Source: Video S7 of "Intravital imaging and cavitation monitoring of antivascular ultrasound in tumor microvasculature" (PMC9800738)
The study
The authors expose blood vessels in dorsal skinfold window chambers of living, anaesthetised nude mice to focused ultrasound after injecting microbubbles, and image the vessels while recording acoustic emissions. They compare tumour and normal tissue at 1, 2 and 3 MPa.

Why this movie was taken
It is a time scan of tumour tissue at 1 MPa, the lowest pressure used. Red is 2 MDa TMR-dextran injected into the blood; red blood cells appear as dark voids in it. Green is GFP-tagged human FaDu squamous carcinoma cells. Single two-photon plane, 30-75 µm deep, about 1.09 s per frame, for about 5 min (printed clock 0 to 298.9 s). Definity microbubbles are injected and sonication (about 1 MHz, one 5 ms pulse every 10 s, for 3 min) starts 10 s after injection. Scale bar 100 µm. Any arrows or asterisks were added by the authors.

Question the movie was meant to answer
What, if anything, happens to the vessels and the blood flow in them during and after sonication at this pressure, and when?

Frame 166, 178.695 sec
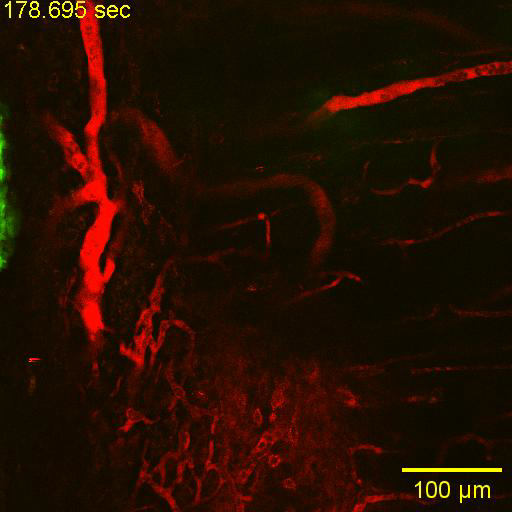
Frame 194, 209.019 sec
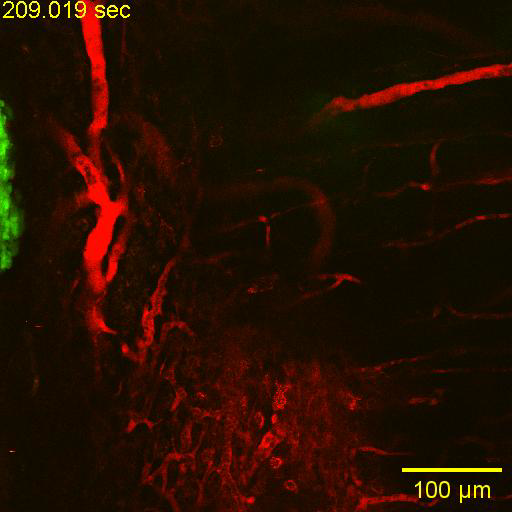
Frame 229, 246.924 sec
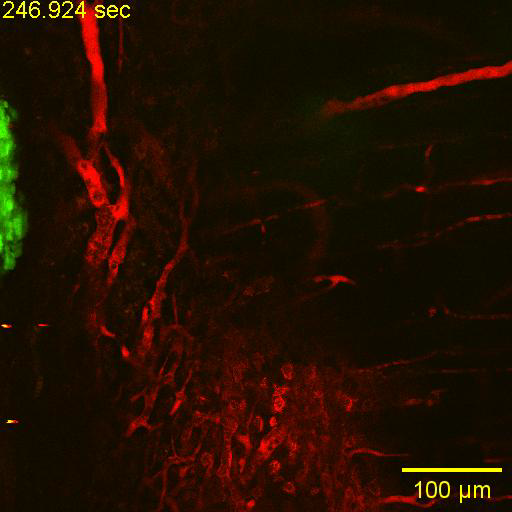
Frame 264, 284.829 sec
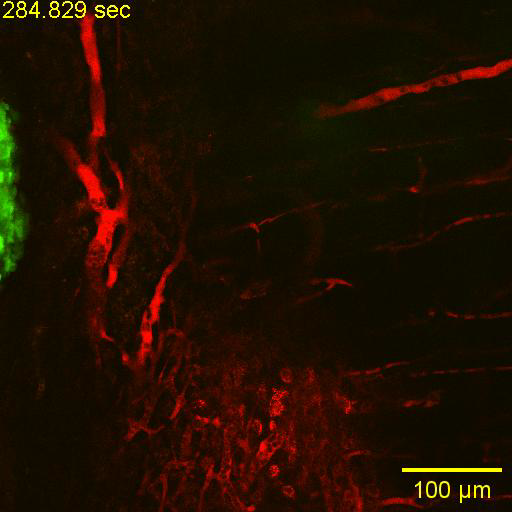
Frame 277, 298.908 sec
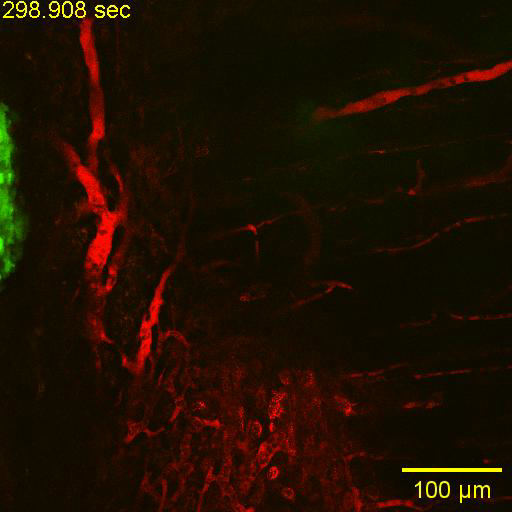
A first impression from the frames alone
Packed red cells stall, then retreat together for about 45 s without rupture or arrest. Seen: the packed voids advance toward the junction until about 247 s, almost rest at 250-255 s, then back away at about 1.4 µm/s while plasma follows from the junction. The cell-plasma border moves down the lumen beside still tissue, so drift in depth does not explain it. Inference: this segment connects two nearly equal pressures, and a small resistance change out of view tipped it. It begins about a minute after the presumed last pulse, so a direct push by bubbles is unlikely. Spontaneous tumour instability, a delayed vascular response or a systemic pressure fall remain open. The authors already report altered flow direction late in this movie; the stall followed by steady plug-like retreat is the added detail.

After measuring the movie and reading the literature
Blood flow in a tumour vessel slowly reverses
In one mouse tumour vessel filmed during and after low-pressure ultrasound with microbubbles, a packed column of red cells slows, stops and drifts back the way it came, an event the authors already print as their flow-reversal example.

What caused this reversal cannot be tested with these files: no sham, baseline or second 1 MPa film is supplied. What can be tested is whether it happened, and it did, once, in one vessel.

In the last third of the film a column of packed red cells, seen as dark voids, enters the wide vessel from below and pushes bright plasma ahead of it to the junction. It stops and goes back. A space-time plot shows an arch with its peak near frame 235, about 253 s on the printed clock. Void velocity passes from -0.6 µm/s at frame 233 to +0.7 at 236, then holds at about 1.2-1.7. The plasma front retreats at 1.28 µm/s for about 50 µm until the film ends.

Several measurements limit the first description. The approach is uneven: it slows at frame 221, speeds up at 224-227, and only then falls to zero. Its speed is uncertain, 4-5 µm/s by voids but about 8 by the front, probably because packed cells alias between frames. Tissue is not still; it drifts about 0.1 µm/s with the retreat, a tenth of the motion. The stall is a zero crossing, not a rest.

Of three vessels tracked through the turn, two change direction (the wide vessel and the thin parallel branch) and the upper branch does not. The two do not keep step afterwards.

A changed resistance elsewhere in the disturbed network is the best explanation, at about 60%. Spontaneous tumour flow instability remains a serious rival. Haze in the lower field rises earlier, but levels off well before the turn and may be focus drift.

Of three other movies opened, one (Video 8, 2 MPa) has a vessel with a similar arch. Video 5 gave no clear case and Video 1 none, with fast flow limiting the test.

The event is in the source paper. Figure 2G shows this vessel with arrows towards and then away from the node, Figure 2A counts such events, the text notes them in connected vessels, and the Video S7 legend mentions altered direction. The same group's chick-membrane paper describes transient and sustained reversals (PMC10945333). Only the time course of the turn and the parallel branch are left as new.

A side point: the figure's four times do not match the movie clock for the same images, but frame number divided by 1.083 reproduces all four. This suggests period and rate were swapped; the stated 1.086 s per frame favours the movie clock. The matching was by eye.

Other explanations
1. Spontaneous unstable tumour flow unrelated to ultrasound: about 28%. For: untreated tumours show red-cell flux changes (PMC2033835, abstract only, over minutes and without direction data); models predict unsteady flow in redundant vessels (PMC9270315). Nothing here decides against it.
2. Systemic pressure or anaesthetic change: about 9%. For: the tracked vessels are all slow late on. Against, weakly: 1 of 3 tracked vessels does not reverse, though a global fall could reverse only connecting segments.
3. Drift or focus artefact: about 2%. Drift is about 0.1 µm/s against 1.3 µm/s and voids move inside the walls.
4. Direct bubble push at the moment of reversal: about 1%. The turn takes several seconds. No 10 s (9.23-frame) periodicity was found in the frame-difference trace, but that test had no positive control and so does not count as evidence; pulse times are not known from this file.

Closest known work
Nearest opened: PMC9800738 (the source; text passages, Figures 2 and 4, supplement text). Same vessel, same event, same name. Left as new: only the measured time course of the turn, and one parallel branch turning with it.
PMC10945333 (opened, passages): same group, chick membrane; bubble activation alters flow direction at once; reversals transient (ms) or sustained (s to min), 35 of 38 transient at 1 MPa, also up- and downstream. Differs: linked to bubble activation as it happens, sustained ones always with red-cell leakage.
PMC9270315 (opened, passages): model; a redundant connecting vessel can carry no flow and support oscillation. No imaging.
PMC10887035 (opened, passages): low-pressure bubble clusters in tumour windows; no match for reversal terms.
Yemane et al. 2019 (not opened; only as summarised in the source supplement): tumour window chambers; flow direction changes become commoner with pressure, 50% of recordings at the highest.
PMC2033835 (not opened; abstract in search): red-cell flux changes in untreated mouse tumours; no direction data.

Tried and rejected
Fixed-threshold plasma front failed and was replaced by the last crossing. Kymographs of 6 other vessels in the main movie were dominated by focus drift or fast flow, so a network-wide reversal is untested. An apparent zigzag in the lower-left vessel at frames 57-85 was not convincing on a closer kymograph. Search for a 10 s pulse mark found none, with no positive control. 'Smooth slowing' was dropped as a description of the whole approach, because tracked speed rises again at frames 224-227.

